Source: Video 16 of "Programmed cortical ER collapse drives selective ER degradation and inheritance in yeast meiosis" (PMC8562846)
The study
The authors film live diploid Saccharomyces cerevisiae (SK1 strain) in sporulation medium, going through meiosis and spore formation, and test which proteins control the shape and position of the ER, including proteins that tether it to the plasma membrane.

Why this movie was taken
It is the control for an artificial tethering experiment. In the companion strain, an anti-GFP nanobody fused to the plasma membrane protein Pil1 holds GFP-Scs2 at the cell edge; here that nanobody is absent. Green is GFP-Scs2, an ER membrane protein that acts as an ER-plasma membrane tether. Magenta is mCherry-HDEL, a marker of the ER lumen. There is no chromatin marker. Single panel, wide-field fluorescence, 30°C. The printed clock runs from 00:00 to 20:00 hr:min, one frame every 20 min (the figure legend says 10 min, but the clock and frame count fit 20 min). Scale bar 2 µm.

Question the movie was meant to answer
Without the artificial tether, where are Scs2 and the ER lumen marker in the cell over time, and are their distributions alike or different?

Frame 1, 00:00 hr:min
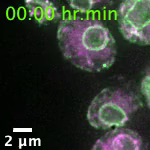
These are diploid yeast cells induced to go through meiosis, in which one nucleus divides twice and the products are packaged into spores. Their ER is one continuous membrane system: the nuclear envelope, a cortical network under the plasma membrane, and a few strands joining them. Scs2 spans the ER membrane, and its cytosolic domain binds partner proteins, such as the long Osh proteins, through which it reaches the plasma membrane and helps to pin the cortical ER [PMC8923467]. mCherry-HDEL is soluble and retained in the lumen, so it reports where the compartment is whether or not it is tethered. With no nanobody on Pil1, GFP-Scs2 is free to move with the ER, and the movie asks whether the membrane tether and the lumen stay together as meiosis remodels the cell.

The two central cells still have undivided nuclei, each outlined by a single closed envelope carrying both markers, so they have not completed a meiotic division; without a chromatin marker the exact stage is unknown. Scs2 also lines the cell edge as a broken, beaded rim, as expected for a cortical network cut in cross-section. One bright cortical focus is strongest in Scs2 but also carries HDEL at about twice the surrounding level, so it is probably a small knot of ER. HDEL overlaps Scs2 at the envelope and in parts of the rim, but a hazier HDEL signal fills much of the interior, probably partly mCherry in the vacuole, where it resists degradation.

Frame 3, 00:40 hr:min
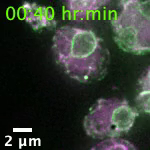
Both central cells are still before nuclear division, and their ER keeps its layout of envelope plus cortex, so Scs2 and the lumen marker remain on the same membranes. What changes is the nucleus. In the upper cell its envelope goes from round to angular, with a sheet or strand carrying both markers running from it toward the nearby cortex. In the lower cell a teardrop-shaped nucleus rounds up and now lies against the cell edge. Cell rotation or a shifted focal plane could explain part of this. In meiotic prophase, actin-driven pulling on telomeres is known to deform the envelope, but 20-min sampling cannot show whether that is happening here.

Scs2 still forms a patchy cortical rim, which argues against wholesale ER detachment. The bright cortical focus is present in all three frames so far and carries both markers, as a knot of ER would. The HDEL haze fills a smooth, broad compartment beside the nucleus, strengthening the vacuole reading; that part of the mismatch with Scs2 is probably not ER.

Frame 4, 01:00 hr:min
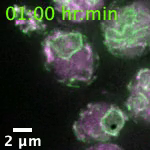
The upper cell's ER is being rearranged before nuclear division, and the two markers now differ in balance from place to place. HDEL is enriched in thick patches flanking the nucleus and vacuole, where Scs2 is relatively weak, while thin Scs2-rich segments remain at the far cell edge, outside an HDEL-rich strip. A plausible reading is that lumen-rich sheets or bundles are gathering inward while tether-rich, thinner ER stays at the membrane, but a changed focal plane could also expose different ER.

The nucleus is now polygonal and stretched toward the cortex, its lower side bent around the smooth HDEL-filled compartment; vacuole pressure may therefore help shape it. In the large neighbouring cell, Scs2 marks long, wavy strands, suggesting cabled ER or a grazing view of its cortex.

The lower cell keeps its undivided nucleus and patchy rim; the dark dot over that nucleus stayed put as the cell moved, so it is an optical artefact. The bright two-marker focus in the upper cell is no longer compact, so that knot of ER has spread out or left the focal plane.

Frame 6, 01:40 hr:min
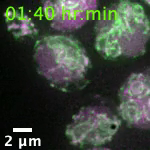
Both central cells carry out what is most likely meiosis I, and their ER then becomes much more tangled. By 01:20 the single envelope of each cell has become two: in the upper cell, angled lobes that nearly meet in a corner beside the vacuole; in the lower, rounded nuclei at opposite ends. Yeast divides its nucleus without dismantling the envelope, so Scs2 and HDEL, both carried by that membrane system, follow the lobes. The upper cell's angular nucleus at 01:00 was therefore close to division, which weakens the prophase-pulling explanation.

By 01:40 the clean outlines have given way to a dense, folded membrane mass containing both markers. ER may be gathering around nuclei approaching meiosis II, but a grazing view of cortical cables or nuclear surfaces could look similar.

Scs2 still marks arcs and beads at the cell edge, so complete cortical detachment has not occurred. HDEL remains relatively strong in a compact patch at the upper cell's edge, while its smooth haze still fills the probable vacuole.

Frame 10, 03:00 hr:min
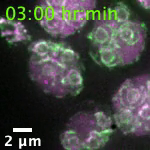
The cells appear to complete meiosis II and divide their tangled ER among the products, while cortical ER leaves part of the plasma membrane. In the upper cell, the mass first withdraws into a band on one side of the vacuole, leaving the membrane over the vacuole almost bare of Scs2. It then separates into two domains, and by 02:40 small round envelopes replace them: three are clear, with a possible fainter fourth over the vacuole. The lower cell shows three compact bodies. This supports ER gathering around dividing nuclei over a merely grazing view.

Scs2 and HDEL largely move together, so native Scs2 tethering evidently does not hold most ER at the cortex. Scs2-bright segments still lie along parts of the edge, mainly where the ER mass itself abuts it. The thin Scs2 arcs in the upper-right neighbour carry HDEL too, so they are whole ER, either left behind at the mother edge or on its way to lining a forming spore. Outer shells and bright arcs around some nuclei are probably ER inside or lining forming spores, but no prospore membrane is labelled. The HDEL-rich, Scs2-poor spot in the upper cell is of unknown identity.

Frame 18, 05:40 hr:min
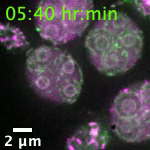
Most of these cells now appear to be building spores, in which the ER takes up a new envelope-plus-cortex layout. The fourth nucleus of the upper central cell, only suspected before, is clear by 04:00. Its meiotic products and those of the upper-right neighbour settle into round envelopes, several inside a wider Scs2-containing shell. Thick arcs hugging the nuclei thin out, so inherited ER has probably spread along each new spore's edge. The nucleus over the vacuole lacks a clear shell; it may be unpackaged, or its shell may be out of focus.

HDEL still shares the envelopes with Scs2 but is weaker in most shells. HDEL haze extends more evenly through the upper cell, probably because the vacuole is squeezed between the growing spores; leakage is also possible.

The lower cell takes another course. Scs2 and HDEL brighten together in clumps from 03:40, and from 04:20 the cell shrinks and loses its nuclear outlines; Scs2 then fades while HDEL stays bright. This suggests cell death, with mCherry outlasting GFP, so that separation is poor evidence about normal tethering.

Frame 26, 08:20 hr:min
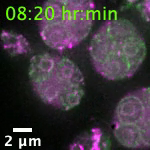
The surviving cells are maturing spores, and their ER is sorting into two populations: inherited ER inside the spores, and remnants in the mother cytoplasm around them. In the lower-right cell and the cell above the four-nucleus cell, Scs2 now outlines smooth, closed shells, each around a nuclear envelope that carries both markers, matching the envelope-plus-cortex layout. HDEL remains weaker in these shells.

The remnants change marker over a short time in each cell. In the lower-right cell HDEL-rich, Scs2-poor foci accumulate from about 05:20. In the upper cell a Scs2-rich edge spot gives way to HDEL in about the same place by 07:00, and in the upper-right cell most edge spots turn HDEL-rich by 07:20, outside the shells where these can be traced. Left-behind ER has thus probably lost its GFP signal while keeping mCherry. Released vacuolar acid and proteases could do this: in other work the mother vacuole breaks open after spore formation and destroys leftover contents [PMC6711709]. This mismatch need not reflect tethering.

Scs2 streaks between upper-right spores are probably abutting spore cortices. The four-nucleus cell lags: its edge still carries patches with both markers, and its HDEL haze keeps a separate region. The envelope over that region blurs at 08:20 together with its neighbour, so a focus change is likely. The clumped lower cell does not recover.

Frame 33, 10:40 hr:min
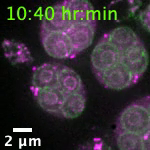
The four-nucleus cell now passes the change its neighbours went through earlier. Between 08:20 and 08:40 its edge patches carrying both markers give way to HDEL-rich, Scs2-poor foci, and the haze region, probably the vacuole, loses its border. Both changes appear together within one 20-min step, as expected if the vacuole breaks open and its acid and proteases reach the left-behind ER. Released acid would dim GFP while sparing mCherry. A focus shift at the same time adds to the change, and no vacuole marker tests the idea here, but the foci stay afterwards, shifting between frames and clustering by 10:40.

Inherited ER is spared, which shows that the spores are already sealed off from the mother cytoplasm. It resolves into four compartments, each with a nuclear envelope inside a Scs2-containing shell. The envelope over the former vacuole is visible again from 08:40 and has a traceable shell by 10:40, which favours a packaged nucleus that had left focus. Outlines still fade transiently, notably at 09:20. The upper-right neighbour also shows four packaged nuclei, and its Scs2 streaks now join shells where spores abut.

Scs2 and HDEL share the envelopes, but Scs2 dominates the shells, perhaps because cortical ER is thin and offers little lumen relative to membrane.

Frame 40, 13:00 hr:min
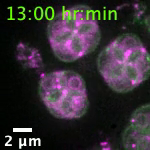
The asci contract abruptly onto their spores, ending the slow shell-building phase, each within about one 20-min step: the upper cell by 11:00, the lower-right by 11:20, the upper-right by 12:40 and the four-nucleus cell by 13:00. The four-nucleus ascus loses about a fifth of its area, from 28 to 22 µm² in section, while its total Scs2 stays the same and its total HDEL rises only about 9%. The sudden HDEL brightness is thus mostly concentration of existing marker into less space, not new synthesis. The HDEL-bearing mother fringe outside the shells disappears, leaving Scs2 spore rims as the outermost line. The lower-right cell loses its fringe with little flooding.

The likely process is collapse of the emptied mother cytoplasm around the spores. It comes about 4 to 6 hours after left-behind ER turned into HDEL-rich foci, so vacuole rupture probably belongs to that earlier step; loss of water or of plasma membrane integrity could drive this one, but nothing here reports it.

HDEL-poor ovals appear where neighbouring spores abut: in the upper-right ascus all four lie near the midpoints between adjacent spores. They are probably contact zones, such as pressed spore walls, rather than organelles. Many nuclear outlines dim in the bright haze, but some survive, clearly in the four-nucleus ascus. Persisting Scs2 rims also argue against death. Whether the HDEL haze lies inside spores or between them is unresolved.

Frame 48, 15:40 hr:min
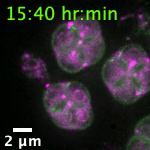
The asci have settled into a slowly changing state after their abrupt contraction, with no second wave of remodelling; the four-nucleus ascus holds its new size. Scs2 still outlines each spore group, and in the lower-right ascus its shells meet in a continuous seam between spores, so this ER-derived membrane survives the transition.

Diffuse HDEL declines gradually in every ascus, but Scs2 falls alongside it and the dead cell's signal fades too, so most of the loss is probably bleaching. The upper ascus loses HDEL somewhat faster than Scs2, which could mean slow degradation of leaked lumen protein. Compact HDEL-rich foci stay bright at its centre and edge, as trapped mother remnants would.

In the upper-right ascus the four HDEL-poor ovals keep their places between adjacent spores around the centre. Such fixed positions fit lasting contact zones between packed spores. The four-nucleus ascus retains one round envelope, blurred around 14:00-14:20 but clear again later, and a second HDEL-rich outline becomes traceable nearby, while ovals lie next to them between spores. Ovals and envelopes in the same ascus show that the ovals are not simply altered nuclei. Persisting envelopes probably belong to intact spores.

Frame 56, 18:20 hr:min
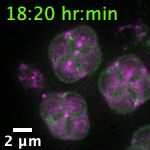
The asci stay in the quiet state reached after their contraction, as expected of mature spores nearing dormancy. They drift together, but their internal layout barely changes. In the upper ascus the main HDEL-rich foci keep their places relative to one another to within about 0.1 µm from 16:00 to 18:20, consistent with remnants wedged between packed, stiff-walled spores, and Scs2 still rims each group and the seams between spores.

In the four-nucleus ascus, the envelopes come and go at different times. The upper one blurs at 16:40 and 18:20, while a lower one stays traceable, and a third appears faintly at 17:00-17:20. Spores at different depths passing through focus explain this better than envelopes dissolving and reforming. At least three nuclei thus probably remain intact.

HDEL-poor ovals sit beside these envelopes, between neighbouring spores, which supports contact zones or gaps over deformed nuclei. HDEL still outlines envelopes more strongly than rims, while Scs2 dominates the rims. The clumped dead cell beside the asci retains HDEL puncta with little Scs2.

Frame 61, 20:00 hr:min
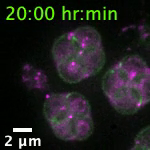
The asci remain in their quiet, mature-spore state, and their ER shows no further remodelling by 20:00. In the four-nucleus ascus, two HDEL-rich envelopes are clear at 18:40-19:00, blur around 19:20-19:40 and are distinct again by 20:00. An HDEL focus at the ascus corner dims and recovers with them, so a focus shift is the likely cause and the nuclei probably stay intact. The upper ascus still shows no clear envelopes, only diffuse HDEL and lasting foci. Its HDEL has fallen by about a fifth relative to Scs2 since its contraction, while the upper-right ascus has kept its ratio, so some of its lumen marker may have been degraded.

Over the whole movie, Scs2 and HDEL share the nuclear envelope and move together when ER leaves the cortex around the divisions, so without the nanobody Scs2 does not stay behind at the mother cell edge in bulk. They diverge mainly later: Scs2 dominates spore rims and seams, while HDEL fills interiors and foci. Membrane-rich cortical ER and mCherry outlasting GFP in left-behind ER probably both contribute, so this late split is weak evidence about tethering.

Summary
Budding yeast ER joins nuclear envelope and cortical network, so it must be remodelled when one nucleus becomes four packaged nuclei. At 00:00 the two central cells have one envelope each and a patchy, Scs2-lined cortex. By 01:20 each shows two nuclei, most likely meiosis I products. By 01:40 their ER has become a tangled mass carrying Scs2 and HDEL; by 03:00 it has withdrawn from part of the cortex and split among the nuclei. From about 04:00 to 10:40, the surviving cells rebuild an envelope-plus-cortex layout inside forming spores. Meanwhile ER left at the mother edge loses Scs2 signal and remains as HDEL-rich foci, from about 05:20 in the lower-right cell, by 07:20 in the upper-right and at 08:40 in the four-nucleus cell; vacuole rupture is the probable cause. The lower central cell apparently dies from 04:20. Between 11:00 and 13:00 each ascus contracts onto its spores in one step; the four-nucleus ascus loses about a fifth of its area with total Scs2 unchanged. Scs2 rims and some envelopes persist to 20:00. Meiotic and spore stages are inferred from ER shape.

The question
Largely answered for this control. Without the nanobody, Scs2 and HDEL share the envelope and parts of the cortex (00:00-00:40), enter the same tangled mass (01:40) and move largely together into the meiotic products (02:00-03:00). Scs2 is thus not held in bulk at the mother cell edge, although some Scs2 arcs remain. Their distributions are similar, not identical: HDEL haze fills the probable vacuole early, and later Scs2 dominates spore rims while HDEL marks foci and interiors (08:20, 13:00, 20:00). That late split is weak evidence about tethering, because mCherry outlasts GFP in left-behind ER and thin cortical ER holds little lumen. The companion movie with the nanobody looks different: Scs2 stays in bright cortical patches and is weak on the nuclear envelopes, while much HDEL still gathers around the nuclei.

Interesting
1. ER left at the mother edge turns HDEL-rich and Scs2-poor within about one 20-min step in the four-nucleus cell (08:20-08:40). In the tethered companion strain the cortical Scs2 patches vanish in one step (09:20-09:40) and HDEL foci remain. Vacuole rupture, with acid dimming GFP, is likely; GFP itself is relatively protease-resistant [PMC6711709]. Test with Vph1, a pH-resistant green marker, swapped fluorophores and a *pep4* mutant.

2. Contraction of each ascus is a second, separate step, about 4 to 6 hours after the first and up to two hours apart between asci. In the study's Vph1 movie, the vacuole outline also disappears about 4 hours before a similar contraction. The order is clear, the trigger a guess. Test with one-minute imaging, a plasma membrane dye, and mutants blocking spore wall assembly.

3. HDEL-poor ovals appear at the contraction between neighbouring spores and last until 20:00. They are probably contact zones of pressed spore walls; spore vacuoles are less likely because the ovals lie between spores. Moderate confidence. Test with a spore wall stain, Vph1 and electron microscopy.

